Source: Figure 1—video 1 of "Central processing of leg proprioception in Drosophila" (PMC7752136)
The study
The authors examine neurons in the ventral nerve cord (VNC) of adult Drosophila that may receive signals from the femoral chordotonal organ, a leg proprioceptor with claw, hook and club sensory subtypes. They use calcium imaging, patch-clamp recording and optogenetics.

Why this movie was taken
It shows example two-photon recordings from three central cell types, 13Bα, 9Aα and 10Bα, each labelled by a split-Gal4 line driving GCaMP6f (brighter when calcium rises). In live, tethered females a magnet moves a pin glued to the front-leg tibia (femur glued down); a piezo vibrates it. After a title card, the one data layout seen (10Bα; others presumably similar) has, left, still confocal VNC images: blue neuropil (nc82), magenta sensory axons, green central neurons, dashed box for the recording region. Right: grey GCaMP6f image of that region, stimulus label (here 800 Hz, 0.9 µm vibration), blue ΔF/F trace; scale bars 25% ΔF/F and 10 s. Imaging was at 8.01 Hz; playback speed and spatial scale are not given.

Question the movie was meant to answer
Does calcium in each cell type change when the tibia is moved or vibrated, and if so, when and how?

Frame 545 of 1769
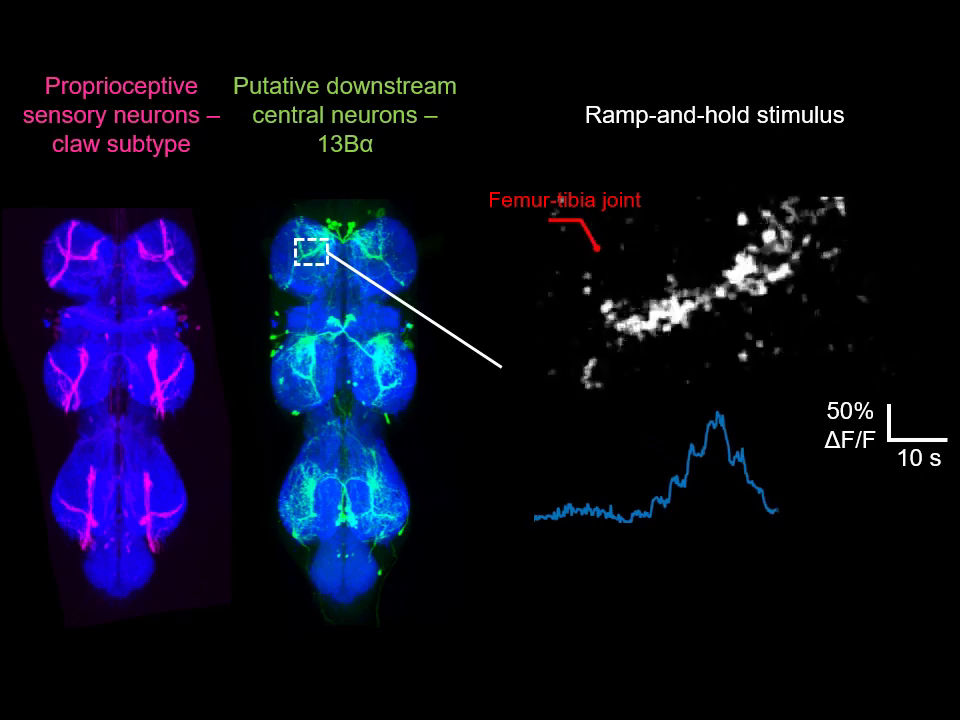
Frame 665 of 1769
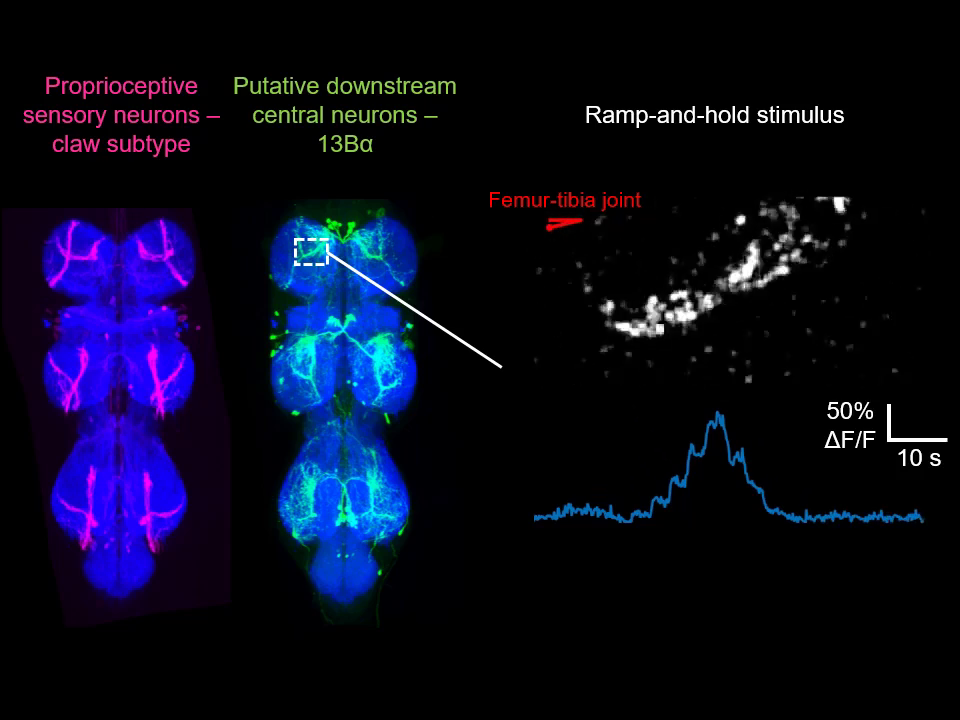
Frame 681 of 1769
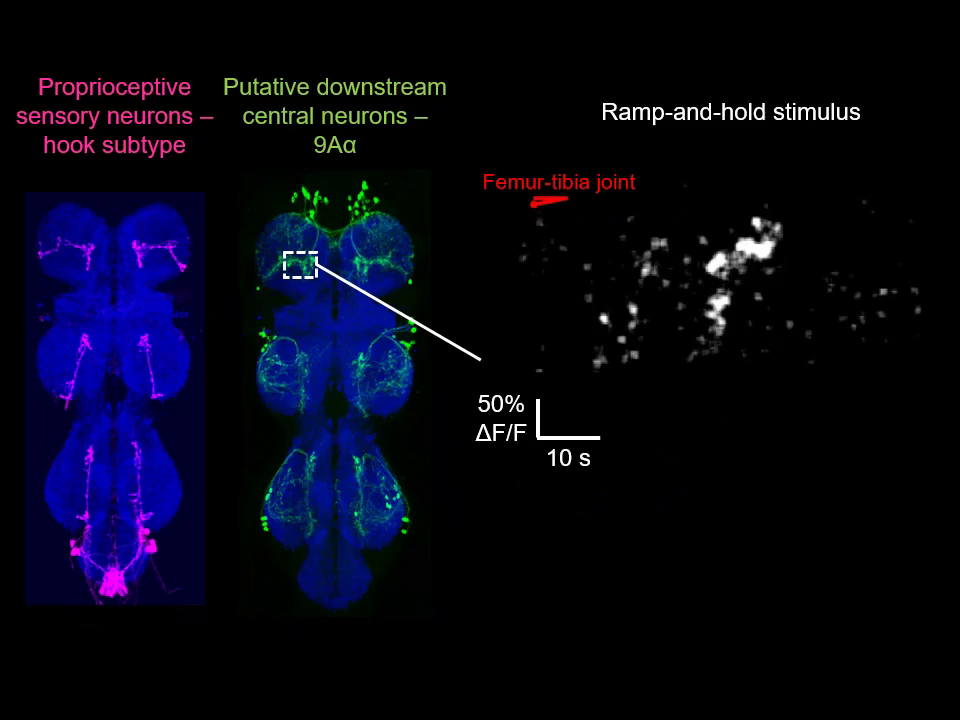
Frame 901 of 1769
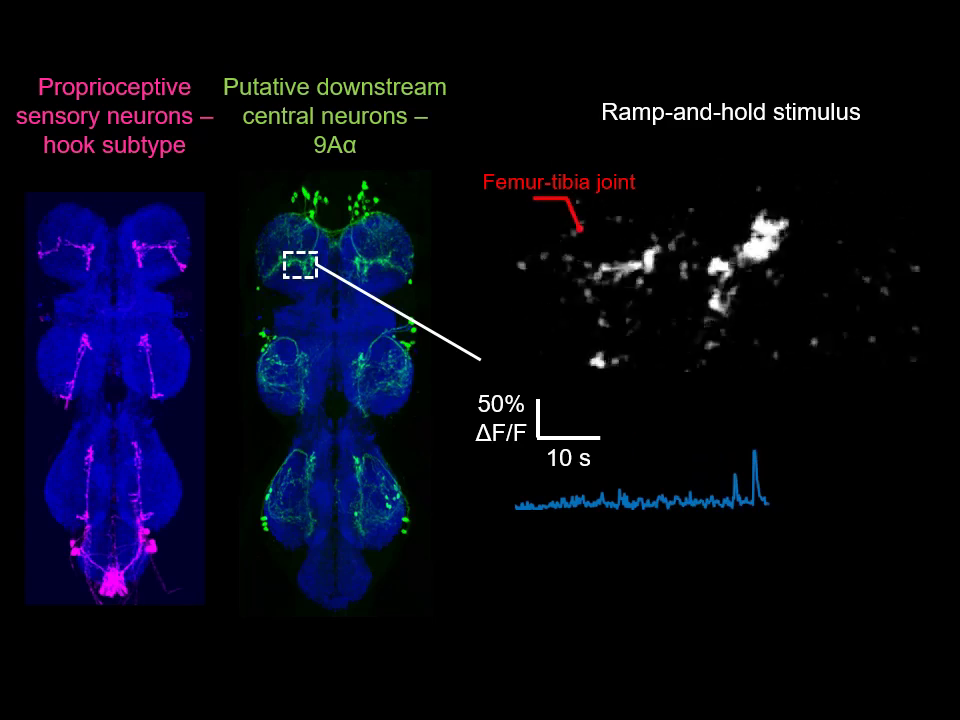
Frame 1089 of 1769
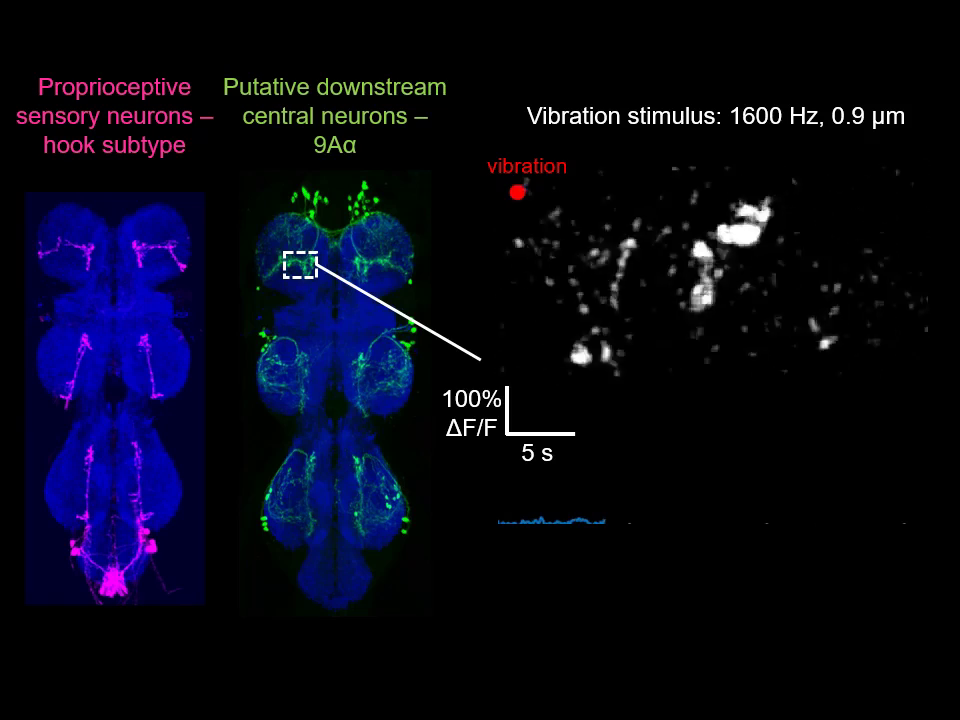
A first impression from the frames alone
The angle range where 9Aα flexion pulses are weak roughly matches the range where 13Bα is active, suggesting possible posture-dependent gating. Seen: 9Aα gives no response to the first small flexion step, then about 35% and 70% ΔF/F while the joint is still extended. It jumps to about 140% and 125% once the joint folds below about 116°. In the other recording, 13Bα calcium is high near full extension and has fallen nearly to baseline by about 120°. Established: the 13B lineage is GABAergic. Inference: tonic, extension-tuned inhibition from 13Bα, direct or indirect, could scale down the flexion signal in an extended leg and release it as the leg folds. The notes proposed claw-driven inhibition in general, and this names a candidate cell. Against it being the only cause: 9Aα pulses shrink again nearer full flexion, where 13Bα calcium is flat. There is one sweep per type, and step order is confounded with angle.

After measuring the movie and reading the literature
Weak early folding responses, not tied to leg angle
9Aα neurons respond weakly to the first leg-folding steps, at leg angles where the inhibitory 13Bα neurons are active, but the paper's voltage recordings show a similar weak start when folding begins from a less extended leg, which argues against a simple angle-set brake from 13Bα; no experiment tests that brake directly.

No test here can show whether 13Bα brakes 9Aα. That would need 13Bα silenced, or equal flexion steps from randomised angles in the same 9Aα cell. What follows is indirect.

The observation is real, in one sweep per cell type. 9Aα gives no clear response to the first flexion step, then 40%, 72%, 144% and 131% ΔF/F as the joint folds from 147° to 73°. In a separate recording 13Bα calcium falls from 134% at 168° to 5% at 117.5°. The ranges coincide. But the silent step was only 6.5°, the later drop in 9Aα occurs where 13Bα is flat, and over all nine steps 9Aα size does not correlate with 13Bα level. The paper plots both cell types.

One sweep cannot separate angle from step order. Figure 4-figure supplement 1B helps: 9Aα voltage in sweeps that fold from 175° and from about 137°. Six of seven rows could be compared. If absolute angle set the response, the first step from 137° should equal the third step of the other sweep, which starts at the same angle. It was smaller in 6 of 6 (0.60 against 0.95 of plateau). In the second sweep the first three steps are about equal in size, yet pulses grew in 6 of 6. Both 9Aα cells in Video 1 also have a weak first pulse, from 143° and 148°, though they are probably among the same rows.

Several measurements weaken this. Heights were read by eye from a small figure. The matched-angle steps differ in size (14° and about 10°). Starting angles are uncertain by about 10°. At the first step, 4 of 6 rows were slightly larger from the less extended start, as gating would predict, and six rows cannot prove equality. One Video 1 cell does not rise smoothly.

My inference, at about even odds, is that 9Aα flexion pulses in these cells recover over the first few folding steps whatever the angle. The mechanism is untested. Inhibition remains possible: picrotoxin depolarises most 9Aα cells and removes extension-evoked hyperpolarisation in several, and 13Bα voltage itself has hysteresis and declines over several steps of a sweep starting extended. A simple angle-set brake fits less well.

The nearest paper is the source itself, which plots the pattern without, in the passages I read, describing it. In the connectome passages read, 9A receives little claw input and no 13B-to-9A connection appears, which is weak evidence. A direct test is equal flexion steps from randomised angles and rest times, with and without picrotoxin or 13Bα silencing.

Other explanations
1. 13Bα inhibition set by absolute angle (the finding), about 12%. For: matching ranges in one sweep each; 13Bα is GABAergic; picrotoxin abolished extension-evoked hyperpolarisation in several 9Aα cells and depolarised most (Fig 5E inset), so 9Aα receives inhibition; extension pulses in some cells also fade as the leg extends, which a posture-dependent brake would predict; 4 of 6 first pulses were slightly larger from the less extended start. Against: matched-angle comparison, 6 of 6; no evidence found of a 13Bα-to-9Aα path. 2. A brake with history, from 13Bα or another extension-tuned source, about 20%. For: 13Bα voltage shows hysteresis of about 0.2 of maximum and falls over the first several steps of a sweep starting extended. Against: 13Bα should be lower near 140° than at 175°, yet the mean first pulse is equally small. Picrotoxin was not tested on ramp-and-hold steps in the figures seen. 3. Weaker hook input near extension (joint or tendon mechanics), about 10%; angle-locked, so the same evidence counts against it; hook ramp data not accessible. 4. Step size alone, about 8%: likely explains the silent 6.5° step, not 40→72→144%.

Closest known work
Nearest, PMC7752136 (opened): same cells and the very plots; reports 13Bα hysteresis, picrotoxin-sensitive extension inhibition in 9Aα and position-dependent inhibition of 10Bα. What is left as new is only the reading that early 9Aα flexion pulses follow steps since folding began, and the untested 13Bα-to-9Aα idea. PMC8665017 (opened, keyword passages): inhibition gates second-order proprioceptive neurons; does not tie 9Aα flexion responses to 13B or to angle in those passages. PMC12048489 (opened, keyword passages): 9A gets club and hook input and about 0.5% from claw; 9A is the strongest input to FeCO axons, mainly hook; no 13B-to-9A result seen there. PMC12844901 (opened, keywords): 13A/13B inhibitory wiring, no 9A hit. The 2018 sensory-neuron paper was not in the open collection.

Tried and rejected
Absolute-angle gating: disfavoured by the two-start-angle comparison, 6 of 6 rows, not excluded. Step size alone: disfavoured by equal-sized early steps. My earlier statement that Video 1 cells start near 137° was not measured; the cartoon gives 143° and 148°. Display saturation: grey images saturate, so only the plotted trace was used. Automatic baselines in Video 1 cell 2 drift after step 4, so only steps 1-3 are used. Searches for a 13B-to-9A link or history dependence in 9A gave no direct test.

